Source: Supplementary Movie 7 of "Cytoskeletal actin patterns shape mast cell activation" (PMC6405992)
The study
The authors use high-resolution live microscopy to follow the cortical actin network at the basal surface of rat basophilic leukemia (RBL-2H3) cells, a model mast cell line, while the cells are activated through their FCε receptors by landing on glass coated with TNP-BSA and IgE.

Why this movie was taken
It is part of the work on which molecular players accompany actin reorganization. The cell stably expresses Lifeact-citrine (cyan, F-actin) and p16 (ARPC5), a subunit of the actin-nucleating Arp2/3 complex, with a Halo-Tag labelled by TMR dye (magenta, Arp2/3). No drug treatment is mentioned for this movie. It is a single-panel, two-colour eTIRF-SIM movie, which images only about the first 100 nm above the glass. The field is a zoom-in on the leading edge (lamellipodium) of one cell during contact formation. Frames are 2 s apart; the printed clock runs from 0 to 38 s. Scale bar 2 µm.

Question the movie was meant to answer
How is Arp2/3 distributed relative to F-actin in this part of the cell, and does that distribution change over time?

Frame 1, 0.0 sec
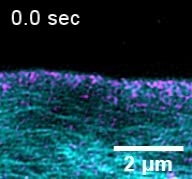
The mast cell is spreading its basal membrane over IgE-coated glass, and the lamellipodium at its margin probably extends the contact by assembling branched actin. In lamellipodia generally, nucleation-promoting factors at the membrane, chiefly the WAVE complex downstream of Rac, activate Arp2/3. The complex binds the side of an existing filament and starts a daughter branch; growing barbed ends push the membrane while the network flows rearward, sheds Arp2/3 and is disassembled or remodelled. Immune receptors are known to engage this machinery; at the T-cell contact, for example, Rac and WAVE2 act through Arp2/3 (PMC4956410). Here p16-Halo reports where the complex sits and Lifeact reports F-actin, so the movie asks whether Arp2/3 stays at the front or redistributes within the network.

At the start, the cell already has a polarised front. Arp2/3 is concentrated in a bright punctate band about 0.3 µm deep directly behind the margin, with dimmer puncta reaching 0.5 to nearly 1 µm. Farther in it is sparse, except for a compact spot about 3 µm inside, where Arp2/3 and actin are both bright. F-actin spans the whole region, including a faint rim at the very edge. Behind the band it forms fibres and arcs running mostly parallel to the margin, and is densest about 2 µm inward, where Arp2/3 is relatively poor. This suggests a branched front passing into a debranched, perhaps myosin-organised, network. One stretch of the margin lags the rest by about 0.2 µm, and one frame cannot show whether the edge is advancing or the actin flowing.

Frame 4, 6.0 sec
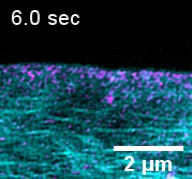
The cell is now clearly pushing its margin outward while its actin network flows the other way: the edge gains roughly 0.2 µm in 6 s, about 2 µm per minute, slightly more along the stretch that lagged at the start. Arp2/3 keeps pace, so its densest puncta again lie just behind the new margin, over glass that was bare at the start. The actin farther in does not come along. Fine fibres 0.5-1 µm back move inward by 0.12-0.15 µm, whereas arcs nearer 2 µm back shift by only about 0.04 µm. The cell is therefore not simply sliding forward, and new branched network is probably being nucleated at the membrane faster than actin flows back.

Most Arp2/3 puncta rearrange between frames, consistent with turnover, though single-frame noise could add to this. One bright Arp2/3 patch, 0.8-0.9 µm behind the margin, persists from 2 to 6 s and barely moves as the edge advances away from it. It may be Arp2/3 retained in older network, or a separate site such as an endocytic patch.

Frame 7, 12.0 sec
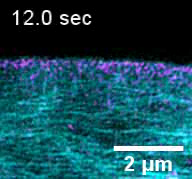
The cell keeps pushing its margin forward at about 2 µm per minute, but unevenly: the stretch that lagged at the start gains up to nearly 0.3 µm, the leading stretch about 0.16 µm, so the front straightens. Arp2/3 again fills the newly covered strip and is brighter along much of the faster stretch, as expected if more nucleation there helps it catch up. The bright core of the band stays about 0.4 µm deep, while its dimmer tail shrinks from roughly 0.6 to 0.5 µm and fine actin fibres parallel to the margin show behind it. Branches may be losing Arp2/3 as the network ages, although image compression blurs faint puncta by 12 s and could account for so small a change.

The bright patch stretches, dims and drifts inward by roughly 0.1 µm, much like the actin around it, ending about 1.2 µm behind the edge. That favours Arp2/3 carried in older, disassembling network over a fixed endocytic site, without excluding the latter. By contrast, a small punctum about 2 µm inside stays put, so not all Arp2/3 there shares this fate. The deepest prominent arc barely moves, suggesting slow flow there.

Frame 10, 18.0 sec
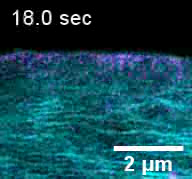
The cell keeps assembling new lamellipodium at an almost constant average rate: its margin gains roughly another 0.2 µm, for about 0.6 µm since the start. The stretch that began behind has gained more, about 0.75 µm against 0.55 µm, so the front is now nearly straight. Arp2/3 keeps pace, and its bright band, still 0.3-0.4 µm deep, covers ground that was bare glass at 12 s. Because its depth has hardly changed while the edge moved further than that depth, the complex is probably being recruited afresh at the membrane and lost behind it. Dimming is hard to read because compression now makes weak interior Arp2/3 signal follow the actin fibres, and TMR bleaching could contribute.

The older Arp2/3 patch fades further and slips inward by about 0.1 µm, now roughly 1.5 µm behind the edge, which again fits release from ageing network. The small deep punctum fades over 14-16 s and is no longer distinct at 18 s, so it was probably not a lasting Arp2/3 site. Near the old patch, an actin arc sharpens while moving inward by about 0.1 µm, probably through filament bundling or alignment; the deepest arc moves much less.

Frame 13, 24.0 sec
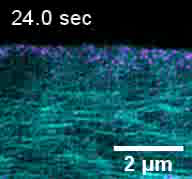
The cell keeps extending its lamellipodium along the whole front, gaining 0.15-0.2 µm at most places, slightly more at one end, and the margin stays nearly straight. Arp2/3 follows, filling the new strip with a punctate band whose bright core is about 0.4 µm deep. Its brightest puncta move from mid-front at 18-20 s to one flank at 24 s, but that flank gains no more than its neighbours over these 6 s, only about 0.15 µm. A local rise in Arp2/3 has therefore not yet been followed by faster protrusion, and single-frame puncta are weak evidence for shifting nucleation.

The older Arp2/3 patch is no longer distinct by 22-24 s, and a short Arp2/3 spur behind the front also fades after 20 s. Both fit release from ageing network, although compression also erases such detail.

An actin arc about 1.5 µm behind the margin moves inward by 0.1-0.2 µm, while the arc roughly 1 µm deeper stays nearly still, so the gap between them narrows. Rearward flow therefore slows with depth, and this could compact front-derived filaments into parallel bundles. Myosin or adhesion might set that brake, but neither is labelled.

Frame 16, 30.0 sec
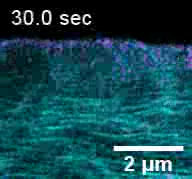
The cell keeps building lamellipodium but now less evenly: part of the mid-front gains about 0.25 µm in 6 s, the rest 0.15-0.2 µm, and the flank richest in Arp2/3 at 24 s only 0.11-0.14 µm, leaving a shallow shoulder. Unlike at 6-12 s, when much of the faster stretch was also brighter, Arp2/3 brightness does not predict advance here; membrane tension, adhesion or filament capping may matter too.

Arp2/3 occupies the new ground all along the margin, in a bright band about 0.3 µm deep along the leading stretch. Near and beyond the shoulder the signal reaches 0.6-1 µm, but it ends there along compression blocks almost half a micrometre across, so deeper recruitment cannot be read from it. The spot seen about 3 µm inside at the start is still rich in Arp2/3, dimmer but in the same place, now nearly 4 µm behind the margin. Some Arp2/3 therefore occupies a stable site that does not travel with the front.

Inward actin flow again slows with depth: an arc about 1.5 µm back at 24 s moves inward by roughly 0.15 µm, deeper ones by 0.05-0.1 µm. Filaments made at the front probably feed both the edge's advance and this rearward flow into the arcs.

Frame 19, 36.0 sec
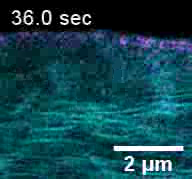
The cell keeps protruding, now nearly evenly: the margin gains about 0.2 µm from mid-front to the flank, and the shoulder between them softens into a gentle slope. Arp2/3 again lies over newly covered glass all along the margin, brightest on the flank. The signal farther back on the flank fades, so the band looks thinner than at 30 s. Its inner limit now coincides with a compression-block boundary, however, so this cannot be taken as the complex condensing toward the membrane. Dimming of Arp2/3 at mid-front, deepest at 34 s, is hard to trust for the same reason.

One weak patch on the flank drifts inward by almost 0.2 µm, falling from roughly 0.4 to 0.8 µm behind the edge. It moves much as the actin does, and with colour this coarse it may be residual Arp2/3 carried rearward or simply an actin-rich feature.

The nearest prominent mid-front arc shifts inward by about 0.13 µm, deeper ones by about 0.05 µm. With the edge advancing, the zone of finer actin between margin and arcs widens by roughly 0.3 µm to about 2 µm, consistent with front assembly feeding both protrusion and rearward flow.

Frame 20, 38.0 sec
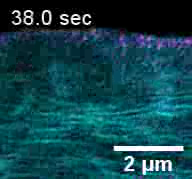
The cell keeps extending its lamellipodium, and Arp2/3 stays with the front: the margin gains about 0.05 µm in 2 s, in line with the earlier rate, and the complex again lies in a punctate strip at the edge, brightest along the flank. Individual puncta change shape and brightness, and the mid-front strip regains some of the signal it had lost at 34 s, so the dimming there was not a lasting loss. The actin arcs shift by 0.05 µm or less, too little to judge flow over one interval.

Over 38 s the edge has advanced by roughly 1.2 µm, about three times the depth of the bright Arp2/3 band. Ground first occupied by the band now carries only about a quarter of the Arp2/3 signal at the present margin but still holds actin, a contrast that overall dimming of the label cannot explain. The front band therefore moves with the edge without spreading inward, probably because Arp2/3 is continually recruited at the membrane and released from older network, which flows back into the arcs. The Arp2/3-rich spot that began about 3 µm inside is now very faint, and fading of the whole image prevents reading that as its disassembly.

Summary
This mast cell spreads over IgE-coated glass by assembling actin at its margin. In lamellipodia generally, membrane-bound activators switch on Arp2/3, new branches push the membrane, and older network flows rearward while losing the complex. The movie fits that cycle without showing the activators.

At 0 s, Arp2/3 already lies in a punctate band behind the margin, with a bright core about 0.3 µm deep and dimmer puncta to nearly 1 µm, while F-actin continues inward as arcs parallel to it. The edge then advances at nearly 2 µm per minute, about 1.2 µm by 38 s, and Arp2/3 occupies each newly covered strip. The bright core stays roughly 0.3-0.4 µm deep. Until about 18 s a lagging stretch advances faster than the rest and the front straightens; at 24-30 s part of the mid-front gains more than one flank, and advance evens out by 36 s. Throughout, actin 0.5-1.5 µm back flows inward at roughly 1-1.5 µm per minute, and arcs beyond 2 µm at about half that or less. Front assembly therefore probably feeds both protrusion and rearward flow.

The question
Arp2/3 is concentrated in a narrow strip at the leading edge, whereas F-actin extends through the whole region and forms arcs where Arp2/3 is sparse (clearest from 0 to 12 s). The distribution moves with the margin: the complex keeps occupying former bare glass, and ground it first held is Arp2/3-poor at 38 s but still contains actin. The band does not spread inward over 38 s. One exception is a fixed spot about 3 µm inside that is rich in both Arp2/3 and actin, clear until at least 32 s. Other movies of this study show many interior actin patterns that contain Arp2/3, so the edge is not its only site in these cells.

The movie answers location clearly but change only partly. Arp2/3 brightness at the edge falls by about half, which could be TMR bleaching, compression loss or a real change. From about 18 s, compression sets colour in blocks almost half a micrometre across, so late changes in band depth cannot be read. One region of one cell over 38 s cannot show what happens later in activation.

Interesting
1. Arp2/3 may stay in the network only briefly. A core 0.3-0.4 µm deep, with edge advance plus rearward flow near 3.4 µm per minute, implies roughly 5-7 s of residence, or about 10 s for the dimmer tail. In XTC-cell lamellipodia a dissociation rate of 0.048 per second is reported (PMC2654150), a mean of about 20 s, so release may be faster here, or the ageing network may lift out of the 100 nm imaged. Confidence is low to moderate. Single-molecule tracking of sparsely labelled p16-Halo would test it, with cofilin, coronin or GMF depletion to ask what removes the complex.

2. Inward flow slows with depth from the first frames onward, which could compact front-derived filaments into arcs. In spreading fibroblasts and melanoma cells, new adhesions trigger such a fast-to-slow transition (PMC2535565). At the T-cell contact, flow also falls from the edge inward (PMC4956410). Confidence is high for the gradient and low for its cause. Actin speckle tracking with labelled myosin II and adhesions, with and without blebbistatin, would separate contraction from adhesive drag.

3. Local Arp2/3 brightness and protrusion are linked only at times. Up to about 14 s the brighter stretches tended to advance faster; at 24-30 s the flank richest in Arp2/3 advanced least. Tension, adhesion or capping may gate advance. Confidence is low, from one margin with degraded late colour. Uncompressed recordings would allow edge velocity and Arp2/3 to be cross-correlated along many margins.

